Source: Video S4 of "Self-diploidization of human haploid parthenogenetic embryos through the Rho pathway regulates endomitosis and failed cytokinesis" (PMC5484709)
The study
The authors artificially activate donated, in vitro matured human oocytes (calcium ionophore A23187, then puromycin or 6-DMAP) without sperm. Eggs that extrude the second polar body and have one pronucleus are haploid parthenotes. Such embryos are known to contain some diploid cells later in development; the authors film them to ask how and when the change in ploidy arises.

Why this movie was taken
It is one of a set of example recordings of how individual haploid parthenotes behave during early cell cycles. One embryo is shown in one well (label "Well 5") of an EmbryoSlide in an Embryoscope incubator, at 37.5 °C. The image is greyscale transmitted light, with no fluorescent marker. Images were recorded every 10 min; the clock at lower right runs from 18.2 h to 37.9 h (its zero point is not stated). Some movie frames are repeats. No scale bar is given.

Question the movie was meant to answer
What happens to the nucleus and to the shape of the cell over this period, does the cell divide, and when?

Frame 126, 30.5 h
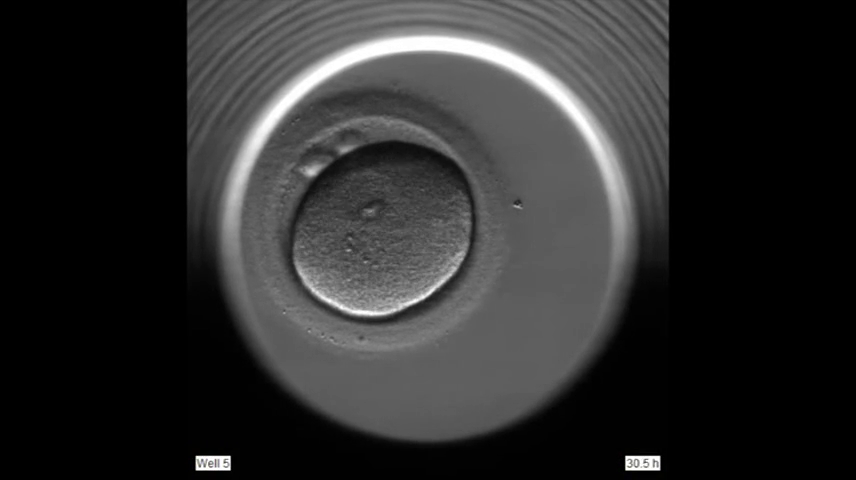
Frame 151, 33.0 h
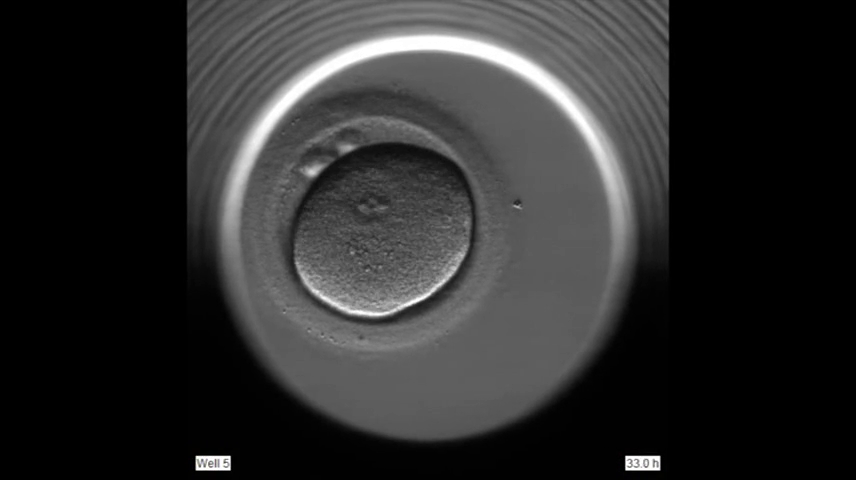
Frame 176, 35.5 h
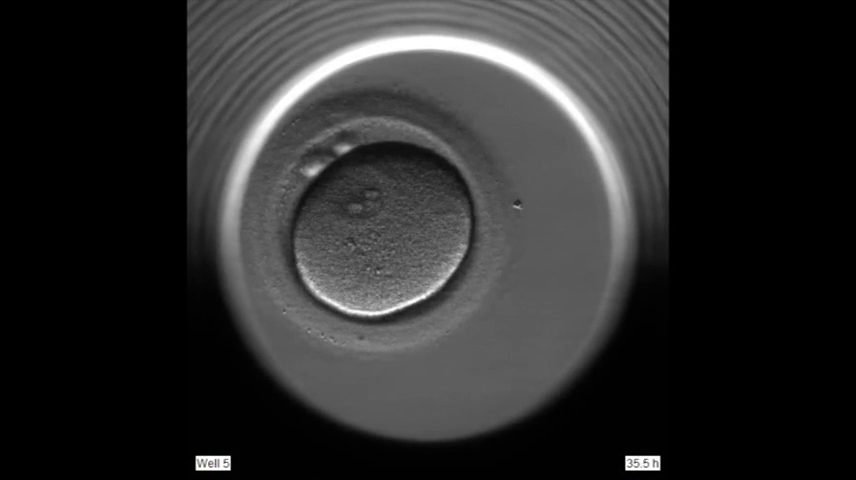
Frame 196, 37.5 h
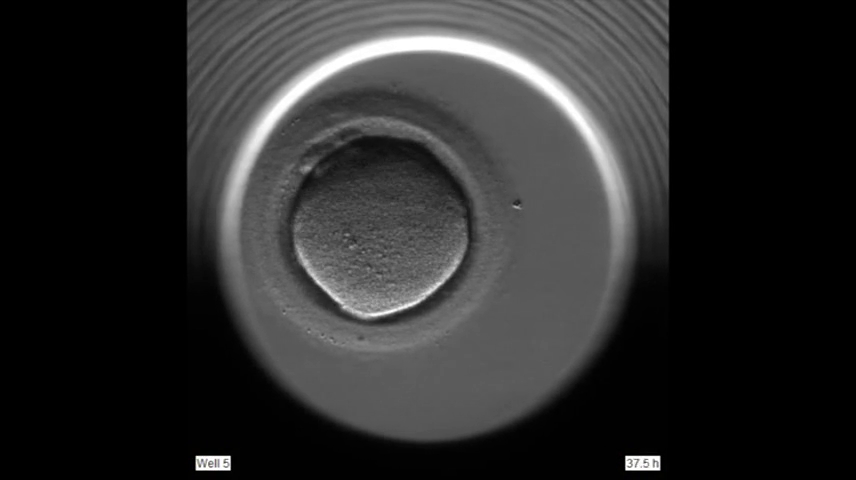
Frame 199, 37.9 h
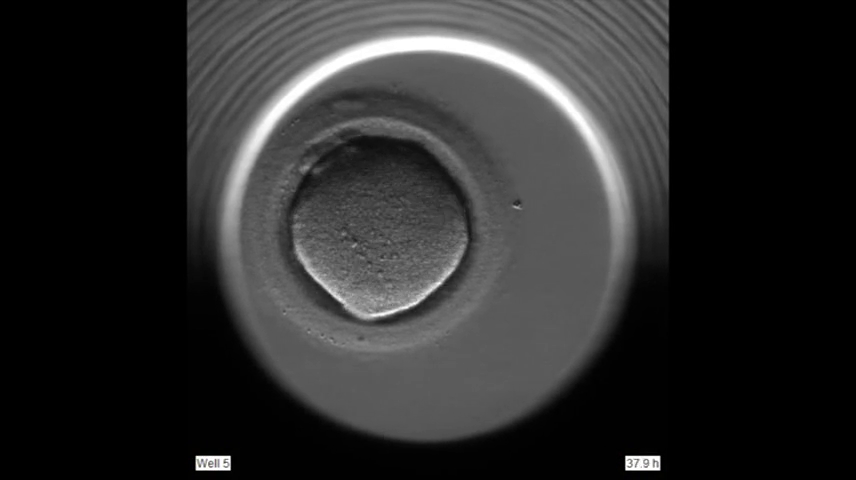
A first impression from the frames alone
The cell becomes faceted within about an hour of breakdown, well before division would be expected. Seen: the smooth oval develops straight flanks, a blunt corner and a small notch, and the shape persists and sharpens to 37.9 h without an ingressing furrow. The earlier notes report a sister parthenote that stayed nearly circular until shortly before its furrow, about 3 h after breakdown. Inference: cortical contraction may be uneven or premature, perhaps because the long pronuclear arrest uncoupled cortical and spindle timing. A failed, early or ineffective constriction would be one route to diploidy, but the movie ends too soon to show that.

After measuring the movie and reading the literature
An unfertilised egg turns angular early in mitosis
In one film, an activated human egg begins to turn from oval to four-cornered about half an hour after its nucleus disappears, with two opposite sides pulling away from the shell, about two hours sooner than two sister eggs first flatten before their furrows; the film ends before showing whether it divides.

The cause of this shape cannot be tested here: there is no marker for chromosomes or actomyosin, the film stops 1.5-1.7 h after breakdown, and only one endocycling embryo was filmed.

What is seen is firm. The egg keeps a visible nucleus until 36.2 h; by 36.4 h it has gone. Until about 35.5 h it is a tight oval with one flat side and two blunt corners. These soften before breakdown; the zona probably imposed them (inference).

A new shape then grows. From 36.7-36.9 h the lower-left flank straightens (curvature 0.89 +/- 0.05 to 0.18 of a circle), a corner sharpens beside it (1.01 to 1.72) and the upper-right flank flattens. The fourfold term rises from 0.006 to 0.021. Flanks move in by 8 and 6 pixels, the polar-body side out by 7; mean radius and zona stay fixed. The rise survives three smoothing widths. The corner is not opposite the polar bodies, and the shape is still sharpening at the end. A small step on the flank reads as slightly concave at light smoothing, which favours an early furrow a little.

Of three one-cell sister films, none shows facets this strong within 1.5 h. S1 loses its nucleus at about 31.3 h, flattens at 34.4 h and furrows at 34.8 h. In S2 the nuclear region is last seen near 29.0 h, correcting my earlier 28.6 h; it flattens at 31.6 h and furrows by 32.1 h. S3 stays mildly angular through its first mitosis. Evidence against uniqueness: S3 becomes somewhat more fourfold at its second rounding, S1 has a fourfold value of 0.0098 before breakdown, and S3 has flatter sides before breakdown.

"Well before division would be expected" fits 2 of 2 furrowing sisters and the paper's median of 3.8 h, but the paper's whiskers reach about 1.2 h. Mouse zygotes are known to distort and round again between breakdown and division, with similar movements in a small human sample. I therefore read this as a strong instance of that known shape change, with slow early cytokinesis as the main rival. Premature contraction caused by the long pronuclear stage, and any route to diploidy, remain untested. The paper does not report the shape: Fig. 1D stops at 36.2 h, so it also does not show that this embryo loses its nucleus and enters an apparent mitosis.

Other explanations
1. Early, slow onset of cytokinesis (about 28%). For: flat flanks nearly opposite (128 and 320 deg), as in S1 just before its furrow (about 170 and 343 deg); still growing at the end; a step that is slightly concave at light smoothing; the paper's breakdown-to-cytokinesis whiskers reach about 1.2 h. Against: in 2 of 2 furrowing sisters flattening leads to a furrow in 0.4-0.7 h and the twofold change reaches 0.11-0.16; S4 takes over 1 h to reach 0.05 and has a large fourfold part.
2. Contraction uncoupled from the spindle by the long pronuclear stage, as first proposed (about 10%). For: early, local, angular. Against: n = 1, no molecular or outcome data; S3, not labelled endocycling, also becomes slightly more fourfold at its second rounding.
3. Zona moulding of the new facets (about 4%). Zona contact probably explains the old corners. The new flanks leave a fixed zona, but remaining contacts may shape corners.
4. Optical, focus or roll artefact (about 3%). Radius, zona and debris are constant. Polar bodies dim as the cell expands over them, so a roll is not fully excluded.

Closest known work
Nearest opened: PMC8713988, Graham et al. 2021: outline tracking of mouse zygotes, with rounder-distorted-rounder sequences around and after pronuclear breakdown, before cytokinesis; similar movements in a small sample of human zygotes with abnormal pronuclear number. Same: distortion inside a static zona in that interval. Left as new: one haploid human parthenote after a long pronuclear stage, with an angular four-cornered outline that I did not find described in the parts read; the supplementary human data were not seen.
PMC5484709 (source, opened): failed furrows and Rho defects, not this shape.
PMC4074839 (opened; pseudo-furrow and ruffling terms gave no match).
PMC12800424 (not opened; abstract): haploid mouse embryos, ring and spindle defects from the second mitosis.
PMC8982894 (not opened; abstract): periodic contraction waves, detectable in most mouse embryos only after the second cleavage.

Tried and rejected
First contour method jumped between rims; replaced and re-checked. Drift, magnification and repeated frames rejected as causes. Zona contact rejected for the new flanks. Smoothing dependence tested: facet growth survives three widths, though absolute curvature values change (flank -0.12, 0.14, 0.43). Absolute flatness was rejected as a marker because S3 is flatter before breakdown. The fourfold term alone is also imperfect: S1 reaches 0.0098 before breakdown. Overall twofold elongation falls almost to zero in S4 although the change has a twofold squeeze. Positive control: S1 and S2 furrows read as -1.02 and -1.26. Not possible: later frames, chromosome or actomyosin imaging, more endocycling embryos. S3's second rounding is cut off, so it is not a usable negative.

